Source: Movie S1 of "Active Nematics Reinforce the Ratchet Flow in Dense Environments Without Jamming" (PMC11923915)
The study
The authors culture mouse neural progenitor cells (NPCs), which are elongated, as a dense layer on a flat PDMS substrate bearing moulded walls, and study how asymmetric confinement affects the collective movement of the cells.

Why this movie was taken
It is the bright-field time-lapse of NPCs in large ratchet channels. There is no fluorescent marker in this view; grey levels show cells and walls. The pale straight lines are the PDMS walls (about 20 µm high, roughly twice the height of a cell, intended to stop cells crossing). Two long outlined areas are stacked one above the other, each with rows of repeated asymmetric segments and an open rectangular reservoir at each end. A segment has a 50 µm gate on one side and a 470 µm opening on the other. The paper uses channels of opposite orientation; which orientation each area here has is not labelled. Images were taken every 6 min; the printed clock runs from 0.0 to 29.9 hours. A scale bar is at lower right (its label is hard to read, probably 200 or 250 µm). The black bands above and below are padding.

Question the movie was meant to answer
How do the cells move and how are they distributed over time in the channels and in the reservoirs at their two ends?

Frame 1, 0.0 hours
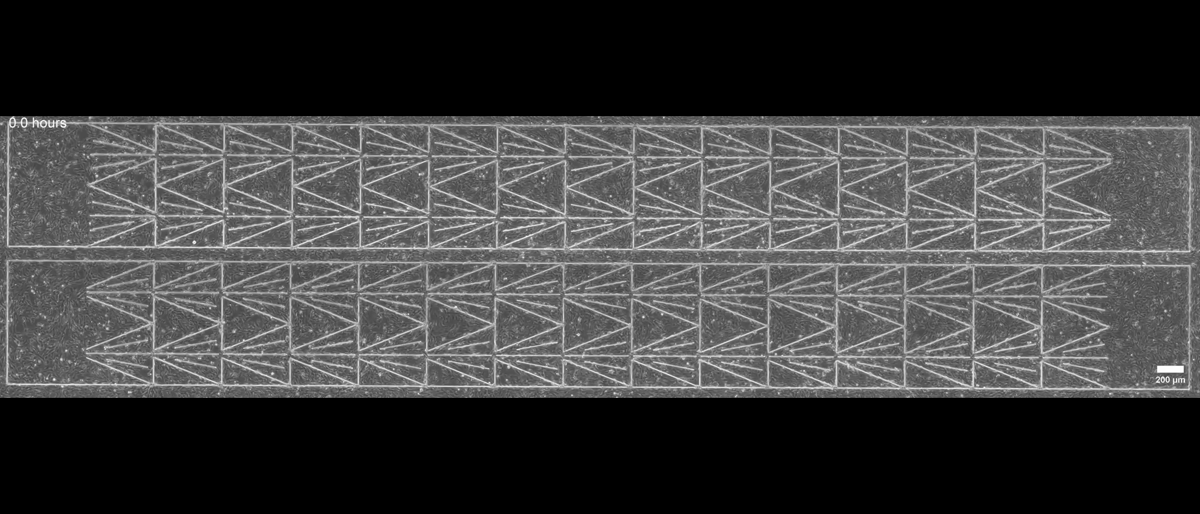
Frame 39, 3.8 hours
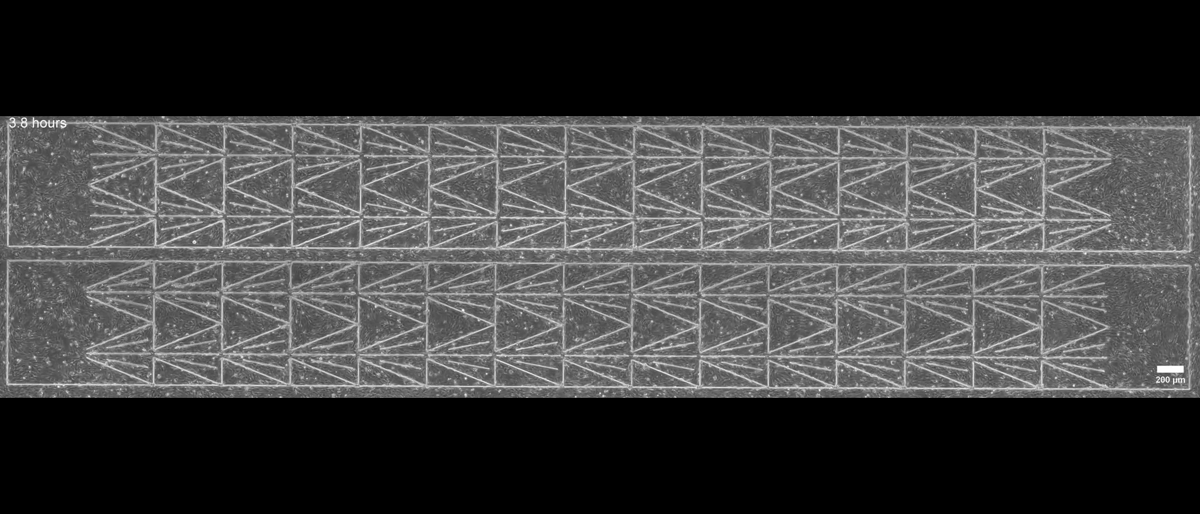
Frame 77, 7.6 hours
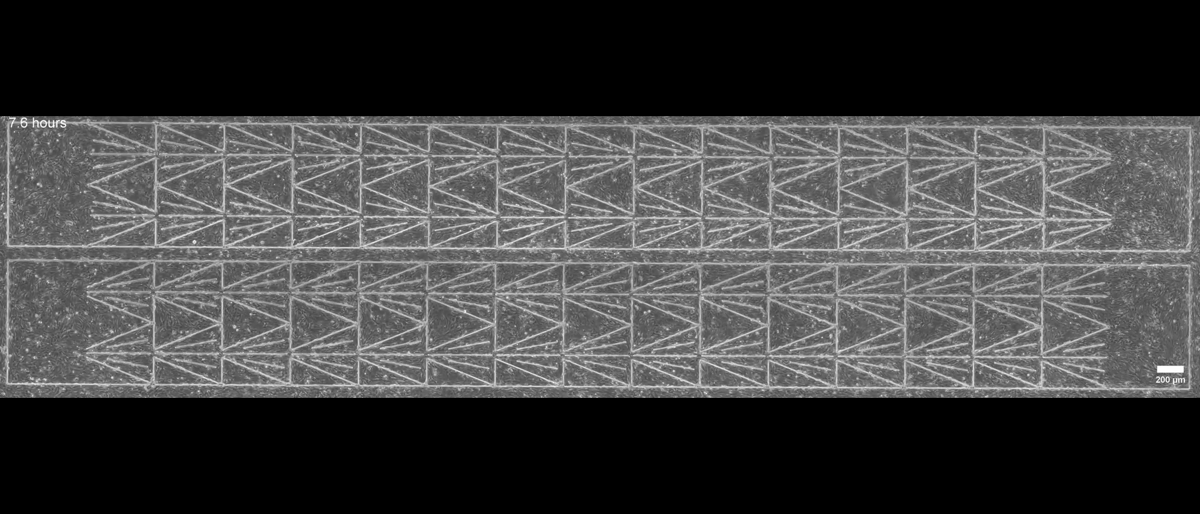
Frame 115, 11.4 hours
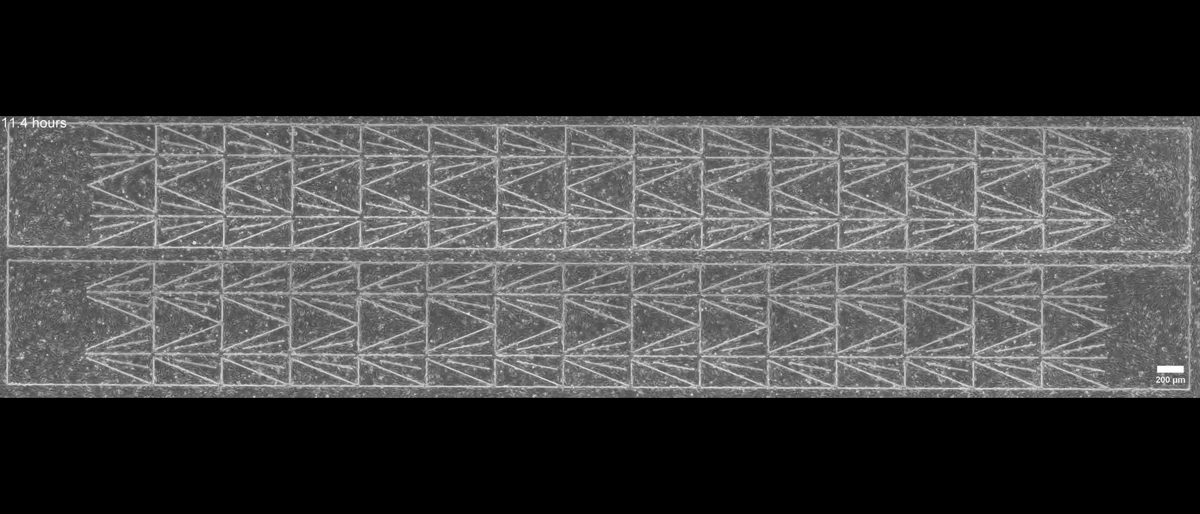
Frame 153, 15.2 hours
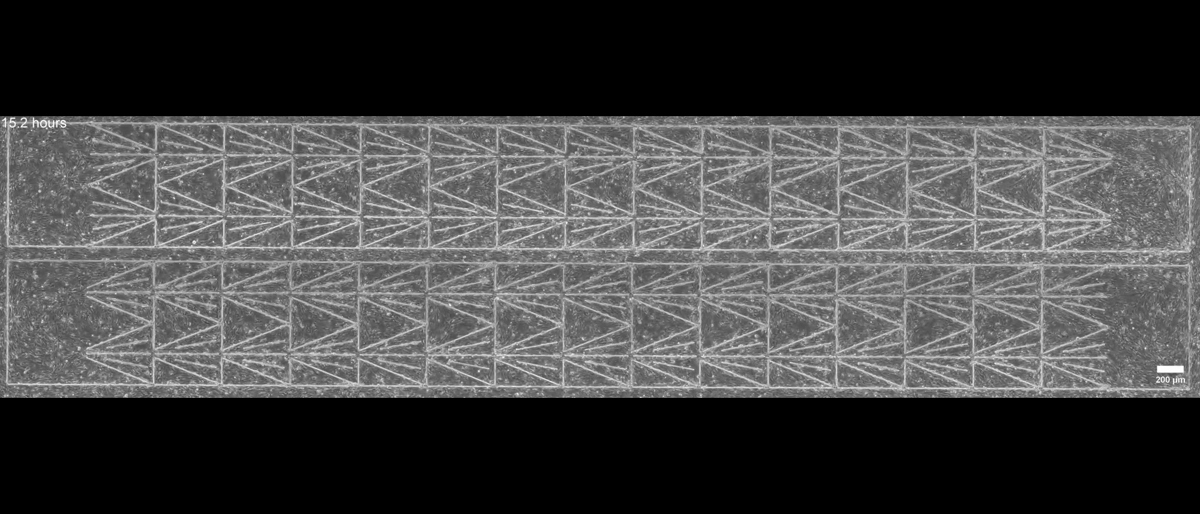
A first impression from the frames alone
Drift speeds do not conserve cell flux: gates are far too slow for a one-layer relay. The notes give about 8 µm/h across the funnels and 13 µm/h at the gates, a ratio near 1.6. A layer of constant density and thickness squeezed from 470 to 50 µm should speed up about ninefold from mouth to gate, although 8 µm/h is a funnel average rather than the mouth speed. Even the faster 17–44 µm/h in the companion movie may fall short. Yet no funnel visibly fills enough to hold the missing cells. Guess: bright, high cells drift toward the gate while flatter, low-contrast cells return beneath or along the fins. Alternatively, cells thicken, die or detach before the gate, or texture tracking underestimates gate speed. The apparent 2–4 µm/h in closed pockets, where sustained net flux should be near zero, suggests that texture drift is not the same as cell flux. This would change the simple relay reading in the notes.

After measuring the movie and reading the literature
Tracked nuclei show no large missing cell flow
Bright-field texture seems to speed up too little at the narrow gates, but nuclei tracked in the one companion ratchet movie speed up in all three visible funnels and show no five- to nine-fold loss of flow, although up to about a two-fold shortfall at the gate and the cause of the flat bright-field profile remain open.

The puzzle: cells squeezed from a 470 um mouth into a 50 um gate should speed up strongly, yet bright-field texture rises only from about 8 to 13 um/h. The first reader suspected a hidden return layer or loss of cells.

The texture reading itself comes back: about 8-10 um/h in the funnel and 12-16 at the gate. It also climbs with time lag, so it is not a clean velocity, and at constant density the expected gate-to-average ratio is about five, not nine.

Two limits come first. The main movie shows no nuclei, so flux in that dish cannot be counted. And my own explanation for the flat profile failed its test: a known conserved flow placed among the movie's real wall pixels was still read as a threefold rise, far steeper than the real 1.1-1.3-fold. The cause of the flat bright-field profile is therefore unknown.

What can be tested is whether nuclei in the same ratchet show a large mismatch. Movie 4 has three funnels, 17.5 h and 1,640-2,080 detected nuclei per frame. Drift rises toward the gate in 3 of 3 funnels (2.6-, 4.3- and 2.0-fold for a 3.6-fold narrowing), and last-to-first-quarter flux is 0.80, 1.28 and 0.60, pooled 0.84 with a 95% range of 0.60-1.39. Re-linking at three radii gives pooled ratios of 0.62-0.71 and changes absolute flux two- to threefold, so only ratios are trusted. No funnel shows a five- to nine-fold loss.

A smaller shortfall remains possible. Crossings fall from 2.0-2.8 per hour in most of the funnel to 1.05 +-0.29 at the gate plane, and the exit is below mid-funnel in both funnels whose exit is visible. The linker reads only 66-79% of fast drift and under-reads both ends of a synthetic wedge, while nuclei per funnel rise 23-35%. Linker error and storage could each cover this; division and death were not scored.

A return layer finds no support but is not excluded. Dim and bright nuclei drift the same way in 3 of 3 funnels, yet brightness is a weak guide to height. Backward crossings are common; the paper reports single-cell reversals every one to two hours (Fig S4).

The source paper covers much of the ground: speed fitted by 1/r in a single splay, which is constant flux in a wedge (Fig 2F), and pocket counterflow (Fig 1E). What is left is modest: a gate-to-mouth budget with divisions scored. Texture drift alone is not evidence of missing cells.

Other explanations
1. Upper bright cells go forward, low-contrast cells return beneath. Against: summing detected nuclei regardless of layer gives a net flux toward the gate without a large deficit, and dim, middle and bright nuclei all drift toward the gate in 3 of 3 funnels (3.5/2.0/3.1; 3.2/5.0/3.7; 4.3/5.0/5.1 um/h). Brightness is only a weak proxy for height, overlapping nuclei may be missed, and bright-field contrast was not compared with nuclei, so this is weakened, not excluded. Many single crossings are backward (23-38 back against 38-55 forward at gates); the paper attributes such reversals to single cells. Likelihood 0.06.
2. Real partial storage or loss: mid-funnel flux up to twice the gate flux, absorbed by filling. For: gate-plane crossings 1.05 +-0.29 against about 2.2 +-0.5 mid-funnel; counts rise in 2 of 2 complete funnels. Against: the last 15% of length gained few nuclei (19.6 to 19.7; 18.7 to 21.5), and the linker under-reads fast drift. Likelihood as a contributor 0.5; as cause of the flat bright-field profile 0.1.
3. Death or detachment before the gate. Not testable; likelihood 0.05.
4. The main-movie dish truly has a flatter cell-speed profile than the Movie 4 dish. Fig 1G (30 h nuclear tracking, 30 segments) has axial arrows that look only weakly longer near the gate; too blurred to measure. Likelihood 0.15.

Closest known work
Nearest opened paper: PMC11923915 (the source). Same: wedge speed fitted by 1/r, total flux expression, pocket counterflow, single-cell reversals. Different: no line-by-line count in a multi-segment ratchet; my rough count is all that is added.
PMC10397335 (opened by keyword search only, no match; abstract seen): image velocimetry compared with underlying agents in collectively moving self-propelled particles. Same general question of image velocity against cell velocity; no funnel. Its findings are not relied on.
PMC8467839 (search abstract only): epithelial migration in agarose channels of different width, constant velocity; straight channels with a free front.
None of the papers listed by my eight searches has a title or opening about a hidden return layer in a cell ratchet; the search was limited to titles and abstracts.

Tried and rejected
Stage drift: walls fixed within about 1 px in Movie 4 and 0.1 px trend in the main movie. Repeated frames: none in the main movie; Movie 4 repeats images and was cut to 176 unique frames. Wall pixels as the cause of the flat bright-field profile: tested, does not explain it. Bright/dim opposing layers: not seen. Wall leakage: nuclear density falls to about 0.1-0.2 of normal on vertical walls; drawn slanted walls are a few pixels off, so crossings counted there were not used and leakage through slanted walls is not excluded. Pocket drift in Movie 4 differs in sign between pockets (about +1 and -4.7 um/h). Absolute flux: not robust to linking radius, so only ratios are used.

